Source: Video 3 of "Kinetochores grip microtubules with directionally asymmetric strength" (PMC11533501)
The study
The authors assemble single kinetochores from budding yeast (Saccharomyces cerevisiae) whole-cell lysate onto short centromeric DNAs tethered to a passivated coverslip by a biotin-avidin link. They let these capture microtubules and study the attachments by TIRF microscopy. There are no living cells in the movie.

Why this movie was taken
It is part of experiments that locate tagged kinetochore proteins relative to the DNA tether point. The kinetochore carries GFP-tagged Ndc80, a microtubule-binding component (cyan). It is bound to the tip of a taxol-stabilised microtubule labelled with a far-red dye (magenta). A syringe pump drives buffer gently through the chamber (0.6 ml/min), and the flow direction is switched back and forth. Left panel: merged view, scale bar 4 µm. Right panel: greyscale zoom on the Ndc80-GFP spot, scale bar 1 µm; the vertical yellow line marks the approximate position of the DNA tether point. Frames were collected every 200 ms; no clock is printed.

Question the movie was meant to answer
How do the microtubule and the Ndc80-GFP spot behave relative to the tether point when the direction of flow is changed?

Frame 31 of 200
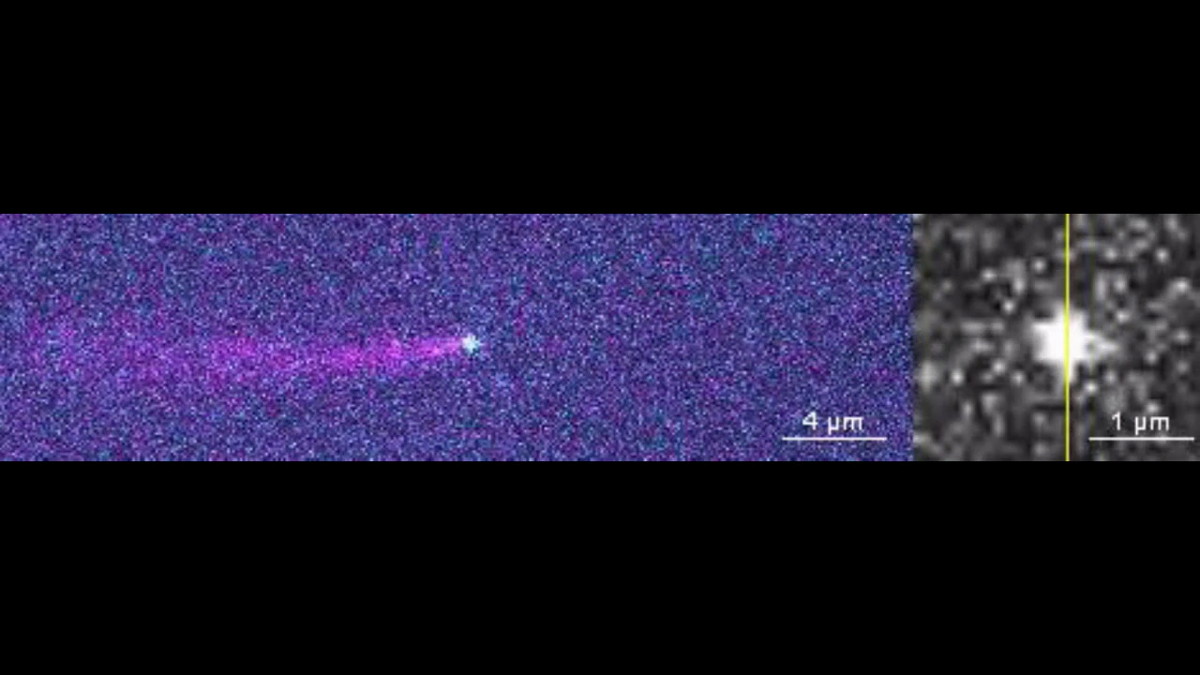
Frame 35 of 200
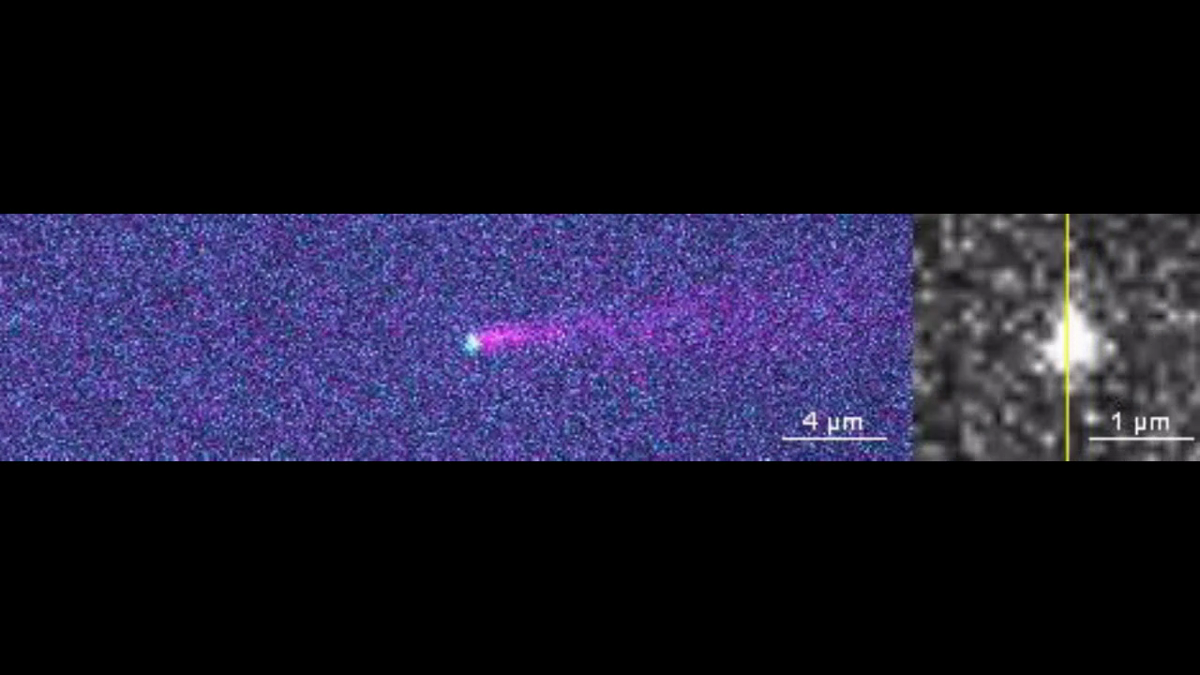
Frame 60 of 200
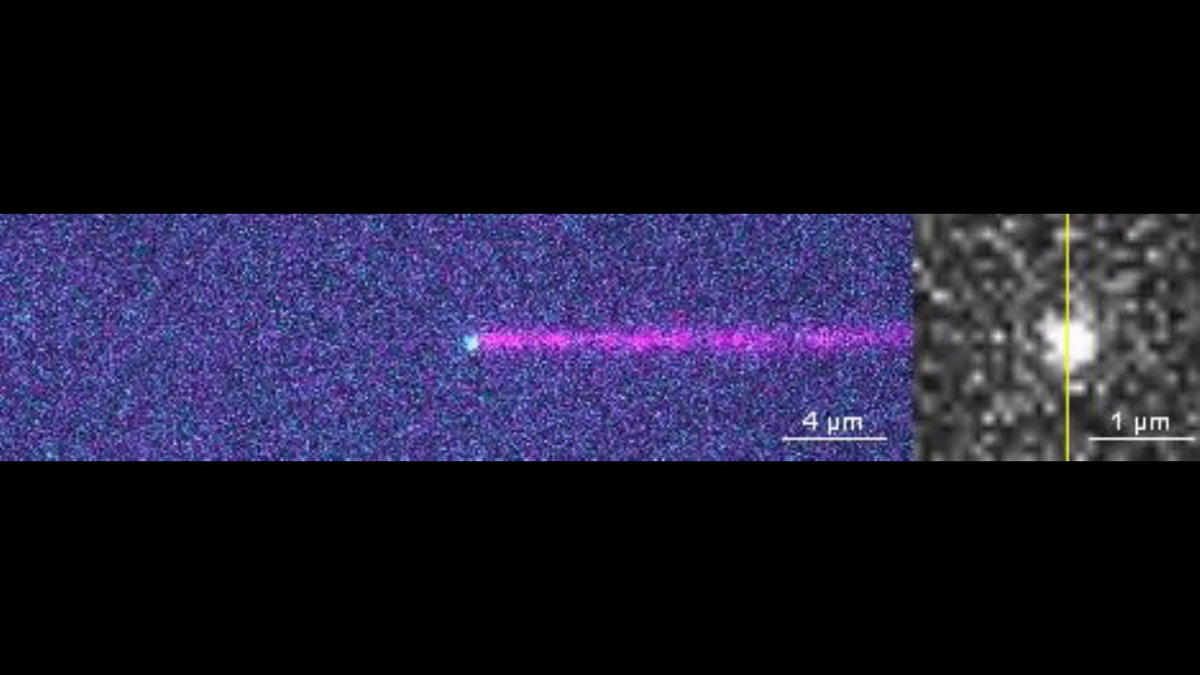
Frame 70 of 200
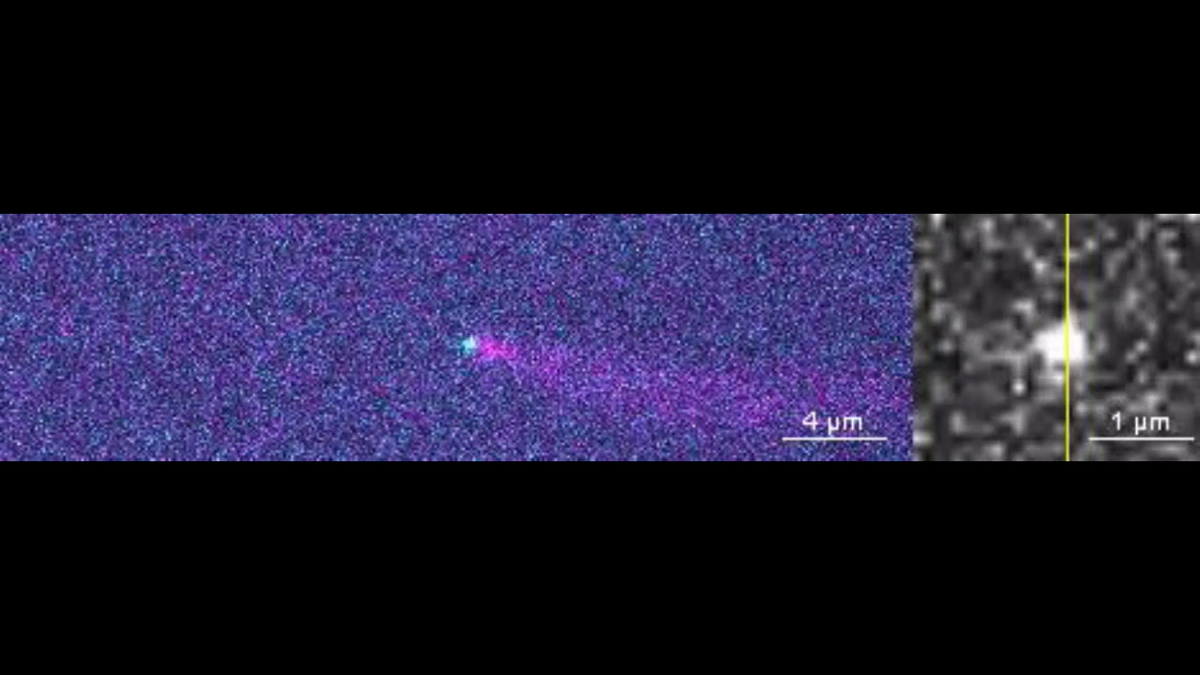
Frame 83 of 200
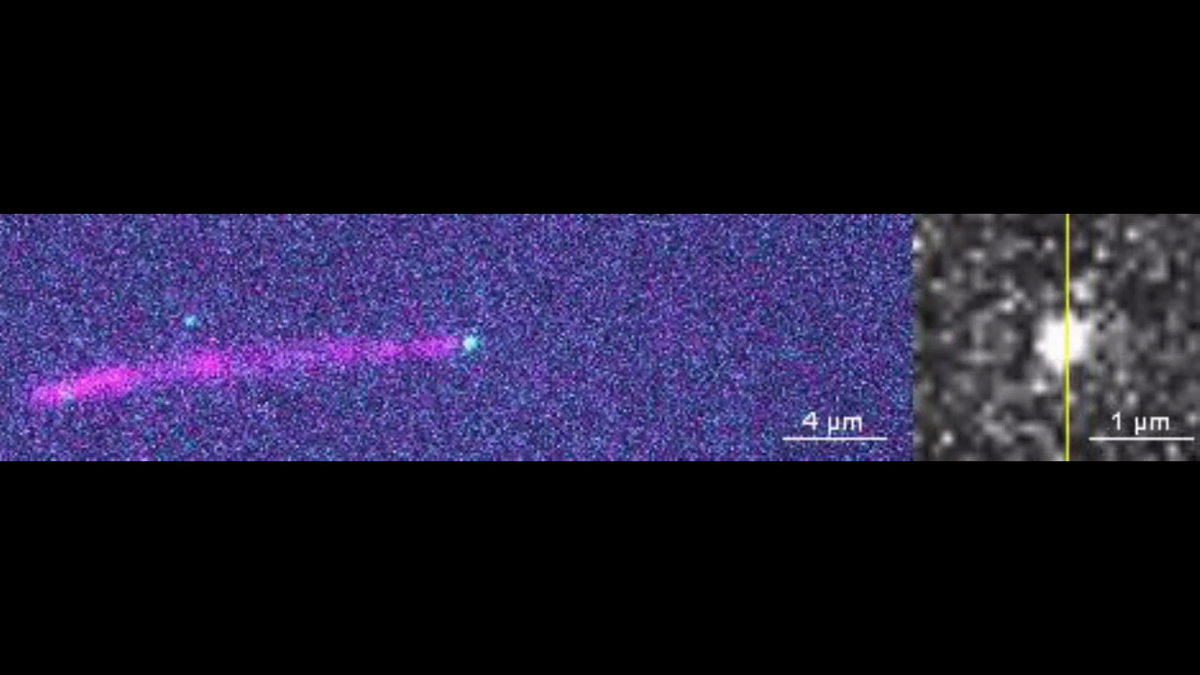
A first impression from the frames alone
The filament seems to take different routes for the two reversal senses, so successive half-turns may add up in one rotational sense. Seen: in all three swings from the original to the reversed direction (frames 35, 109, 185), the stub or haze reappears tilted to the upper side of the flow axis. In both swings back (frames 70-83 and 144-148), the filament hangs to or passes the lower side. Joined up, the route runs right, lower side, left, upper side, right, a consistent clockwise sense. The notes describe single swings but not this pattern. Inference: the transient flow may have a sideways component whose sign depends on pump direction. Alternatively, the joint may be anisotropic or chiral. If turns do accumulate (up to about 2.5), the unresisted pivot would suggest a free swivel, such as a single-bonded DNA end, rather than a torsionally stiff joint. Caveats: five events on one filament; three swings are mostly out of the TIRF layer at mid-passage; before frames 35 and 109 the slack filament bows slightly to the lower side, so those swings could be near-straight passes over the top; the frame 1 haze lies on the upper side.

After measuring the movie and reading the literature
Flipping microtubule: one-way winding not established
When buffer flow reverses, a tethered microtubule swings about its anchor, but only three of five listed swings show their side, the start of the movie disagrees, and a second filament turns mostly the other way, so a one-way winding rule is not established.

Reversing the flow makes the microtubule swing half a turn about its DNA tether. The first reader proposed the upper side for left-to-right and the lower side for right-to-left, so that half-turns might add up.

Three of the five listed swings have a readable side, and all three fit. Both right-to-left swings pass the lower side, one seen throughout (frames 69-79: -9, -69, -126, -168 degrees). The last left-to-right swing rises on the upper side at 181-184, although its crossing falls between frames. The other two are unresolved: the filament leaves the TIRF layer, and an injected-arm control shows that an arm at half brightness would be found in only 17% of frames. Their upward tilt on reappearance, clear at 35 and marginal at 109, does not show the route.

A sixth event speaks against the rule. In frames 1-3 the filament comes down to the left from about 140 degrees, on the upper side. Its beginning is not recorded, but the evidence is of the same kind as for frame 184.

Video 4, a side-attached filament, is the only other reversal movie. Both left-to-right swings pass the lower side, opposite to the rule, and the last right-to-left swing passes the upper side. These three are counterclockwise. Two earlier right-to-left swings cross within one frame and first appear lower-left, which hints at the other sense but does not show it.

Thus no rule holds across the two filaments. A bias particular to each chamber is not excluded: each movie has three of three readable swings in one sense, a result expected one time in four by chance in each. In the main movie the steady directions are also about four degrees from antiparallel, so flow or geometry is not perfectly symmetric. Testing it needs other filaments or beads in the field, swapped lines and many reversals; these movies contain none of them. Flow at the filament, force and torque were not measured, so any cause is inference.

The free pivot itself is ordinary. The paper describes and draws tip-captured filaments swivelling in three dimensions and side-captured ones turning like propellers. Video 2's filament turns in both senses without described reversals. One primer carries a 5' biotin, so rotation about a single bond is expected without any accumulated turns. The paper's plots omit reorientation intervals, as does the later protocol, PMC12833015.

My reading is a free tether whose route is decided afresh in each slack phase (about 60%), with a chamber-specific flow bias next (about 35%) and a ratcheting joint unlikely (about 5%).

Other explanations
1) A bias particular to each chamber or position, from transverse flow tied to pump direction: about 35%. For: 3 of 3 readable swings in one sense in each movie, opposite between them; tails lean before the near-anchor stub (67-70). In the main movie the steady azimuths are not antiparallel: 179.7 to -179.0 deg leftward, +3.6 to +4.2 rightward, repeatedly, so flow or geometry is not perfectly symmetric. Against: frames 1-3 here; Video 4 frames 21 and 96 first appear lower-left (-165, -168 deg), suggesting but not showing the opposite sense, since the crossing is within one frame. The steady tilt alone does not predict lower-side returns. Needs another filament or bead in the same field: none is in the cropped movies, so it cannot be run.
2) Chiral or anisotropic joint that ratchets: about 5%. For: only the same runs of three. Against: frames 1-3, and opposite sense in Video 4 (side-attached, so not a clean control). Needs torque, multi-biotin tethers and many reversals: cannot be run.
3) Passage nearly overhead in the two unresolved swings: likely for 107-109 and possible for 33-35, but not shown, because a dim sideways passage would be missed.

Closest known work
Nearest opened: PMC11533501 (the source, by passages and figures) and PMC12833015 (same 'flip-flop' assay as a protocol, by passages). Both report tip-attached filaments swivelling in 3D out of the TIRF layer, propeller rotation of side-attached ones and 180-degree flips, and both exclude reorientation intervals. What is left over is only the side taken per swing in two movies, too few to be a result. Seen only as search abstracts: PMC5050023 (human kinetochores as swivel joints, in cells) and PMC7154992 (torsionally constrained DNA in magnetic tweezers); different systems. My searches returned no paper on which side a tethered microtubule passes on flow reversal; they were few and cover open papers' titles and abstracts.

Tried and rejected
A four-quadrant signal was confounded by frame-wide background shifts and replaced by the upper-minus-lower difference. My first draft read the null at 107-109 as evidence for overhead passage; the injected-arm control (17% detection at half brightness) does not allow that, so it was withdrawn. My first draft also counted Video 4 frames 21 and 96 as same-sense swings by the other side; the frames show only arrival from the lower-left, so they are now hints. Frame 1 is kept as partial evidence because its start is missing. The near-arm azimuths in Video 4 are ambiguous (two arms), so only the long arm is used. Video 1 azimuths were mostly low-contrast and were not used; Video 2 turn counts are limited by steps to 82 deg.

